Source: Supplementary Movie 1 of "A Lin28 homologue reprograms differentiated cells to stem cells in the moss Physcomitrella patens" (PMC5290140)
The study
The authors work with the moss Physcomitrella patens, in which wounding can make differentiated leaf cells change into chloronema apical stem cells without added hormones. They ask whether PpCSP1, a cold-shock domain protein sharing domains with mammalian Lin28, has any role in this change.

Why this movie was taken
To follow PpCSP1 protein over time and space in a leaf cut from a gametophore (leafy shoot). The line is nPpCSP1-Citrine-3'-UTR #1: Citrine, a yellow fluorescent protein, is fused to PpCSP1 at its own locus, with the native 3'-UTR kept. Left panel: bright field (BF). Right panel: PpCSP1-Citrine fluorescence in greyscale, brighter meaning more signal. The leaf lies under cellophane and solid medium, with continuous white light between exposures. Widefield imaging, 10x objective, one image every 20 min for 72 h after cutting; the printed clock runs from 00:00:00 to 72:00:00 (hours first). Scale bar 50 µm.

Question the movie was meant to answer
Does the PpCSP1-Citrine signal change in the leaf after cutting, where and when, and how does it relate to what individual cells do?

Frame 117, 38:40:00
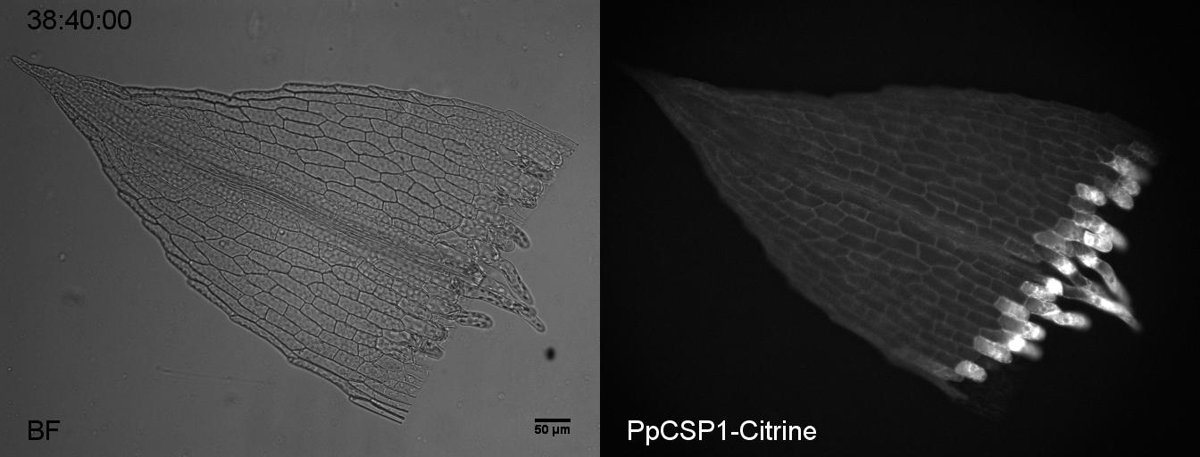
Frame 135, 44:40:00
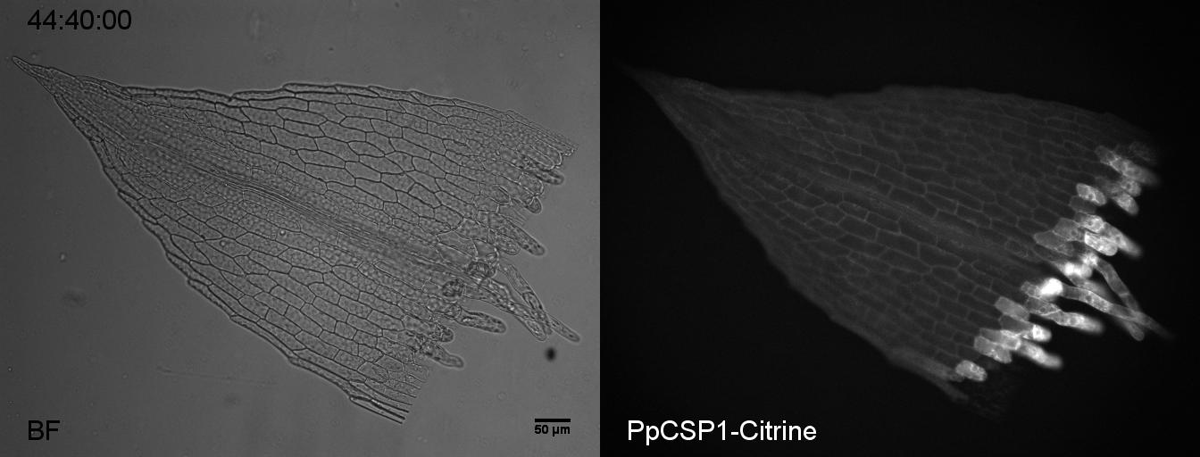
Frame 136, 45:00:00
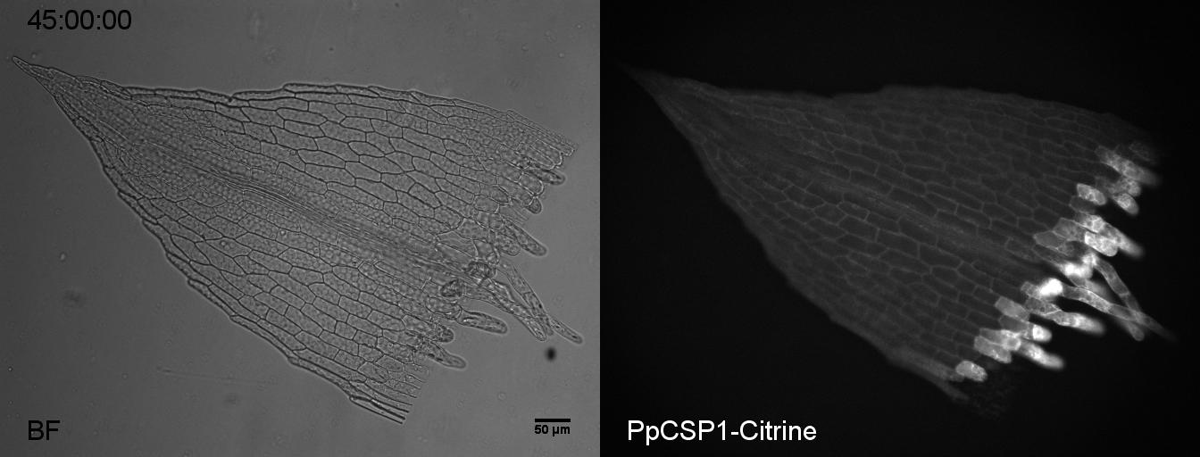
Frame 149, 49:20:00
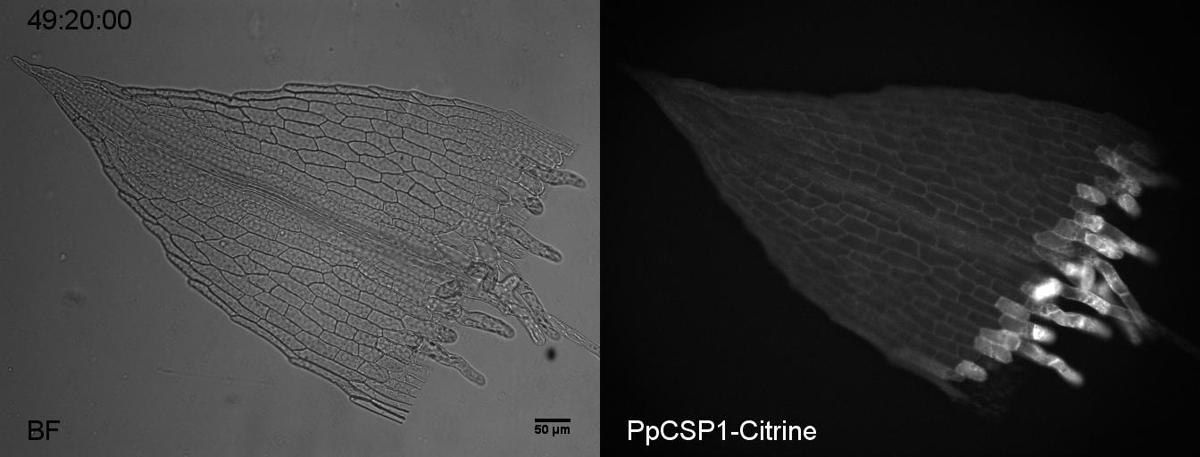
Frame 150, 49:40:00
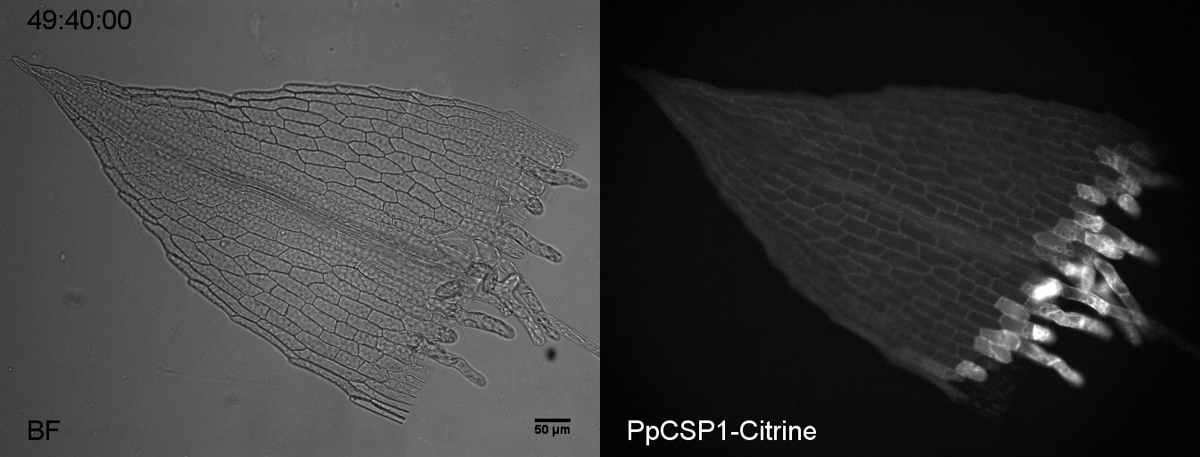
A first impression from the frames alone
The proximal cell keeps the most PpCSP1 while the growing tip cell dims, opposite to a simple apical stem-cell marker. Seen: from about 34 h sharp signal steps separate filaments from bright bases, and the base below the midrib remains the brightest object for about 20 h while the tip cells beyond it dim. If PpCSP1 simply tracked stem-cell identity, the tip cell should be brightest. Inference: unequal inheritance, retention in a non-expanding cell, dilution by tip-cell vacuole growth, or base cells primed as branch initials. Thickness and out-of-plane overlap inflate widefield brightness of compact cells.

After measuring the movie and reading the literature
Bright bases in moss filaments often sprout
In one cut moss leaf, four compact glowing cells low on new filaments turned out to be starting, or sitting at, new outgrowths, so they do not show that a resting base cell keeps the stem-cell protein while the filament tip loses it.

When a moss leaf is cut, edge cells sprout as filaments whose tip cell is the stem cell. The first reader saw compact bright segments at filament bases and dim tips, and suggested that a non-growing proximal cell keeps PpCSP1. The test that would settle this, an in-focus ratio to a free cytoplasmic protein, cannot be run on these movies.

The brightness is there. Just below the midrib one cell is display-saturated from about frame 110, beside a sharply dimmer segment, and outshines the tip in all four frames profiled. But it does not rest: a dark round body appears in bright field by frames 118-126 and lengthens from about 28 to 56 um. All four bright low spots I followed coincide with an outgrowth. These are 4 of 30 tracked spots, chosen by eye; bright leaf-edge cells that do not visibly sprout also exist, so brightness alone does not predict branching. That the main cell is the proximal daughter, not an overlapping neighbour, is inferred.

Base over tip is not a rule. It holds in 1 of 3 filaments profiled in this movie; in the other two the tip side is equal or brighter after division, though extreme tips fade, and one reverses when its base bulges. In Movie 3 the tip beats the subapical cell in 4 of 4 frames of one filament. In Movie 4 the distal third beats the proximal third in 11 of 14 filament-time pairs, with 1 tie and 2 reversals showing division peaks. Both are colour-order proxies with hand-drawn placement.

Tips look less sharp than bases in 2 of 2 filaments, which fits defocus, but overlap makes this weak. A real decline in tip cells is also plausible.

The source covers the matter. It reports PpCSP1 in apical cells and side-branch initials, with gradual decrease after reprogramming; Fig. 2a, from this movie, labels a compact bright cell as the distal stem cell with a dim proximal partner. Wild-type controls are dark. Published plots stop at about division, so daughters are not quantified. In the Peer Review File, Reviewer 4 raises the same tip dimming; the authors blame the focal plane; the reviewer doubts it, citing dim tips near focus; the authors add data on gradual decrease.

Unequal retention is therefore not supported, though not strictly excluded. What remains new is only the assignment of four bright spots to outgrowths. Whether high PpCSP1 precedes sprouting rests on one cell and is untested.

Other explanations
1. Thickness, axial orientation or overlap inflates compact cells: about 50% as a contributor, 12% as the whole. For: widefield, clipped, darkens in bright field. Against: in-plane buds in Movie 3 are also bright.
2. Real decline of PpCSP1 in regenerated tips over successive divisions: about 50% as a contributor to dim tips. For: stated in the paper; near-focus dim tips noted by Reviewer 4. Against, for base over tip: tip exceeds subapical cell in Movie 3 (4 of 4 frames) and distal exceeds proximal in Movie 4 (11 of 14).
3. Unequal inheritance or retention in a resting proximal cell: about 8%. For: sharp step at f110-112; base over tip in 4 of 4 midrib-filament frames; 2 of 14 reversed pairs in Movie 4. Against: the bright cell elongates; tip side equal or higher in 2 of 3 Movie 1 filaments; Fig. 2a inset shows a bright distal and dim proximal cell.
4. Phragmoplast or division signal: explains short flashes and the Movie 4 reversals; under 5% for the long plateau.
5. Dying cell: under 5%; it elongates.

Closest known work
PMC5290140 (opened; source paper and its Peer Review File): same movie, tip dimming raised by a reviewer and answered; branch initials reported PpCSP1-bright. Left as new: only the assignment of four bright low spots in Movie 1 to outgrowths, a small application of what the paper states. PMC5432521 (passages opened): a reprogramming leaf cell inhibits its neighbour; same system, different question; passages returned do not mention CSP1 or Citrine. PMC3344888, PMC6511839, PMC12316476: seen in search lists only, not opened.

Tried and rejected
Correction to my first version: the Movie 4 box test had 6 of 8 usable pairs (tip 149-236, subapical 3-50), not five; 1 was off target in both boxes (1 against 2) and 1 went against (5 against 49) because the box missed the tip. These come from only 3 filaments, and very low subapical values may be background. Replaced by profiles (11 higher, 1 tie, 2 reversed of 14); some hand-drawn paths run partly off the filament (for example D at 50 and 58 h), background scores about 65, and values are a colour-order proxy. Jet-map inversion of Movie 3 rejected: residual about 38 colour units. Mask before f116 merges with neighbours. Edge sharpness is confounded by overlap. Total signal per daughter not measurable because of clipping and overlap. Fate of all 30 tracked spots not scored.

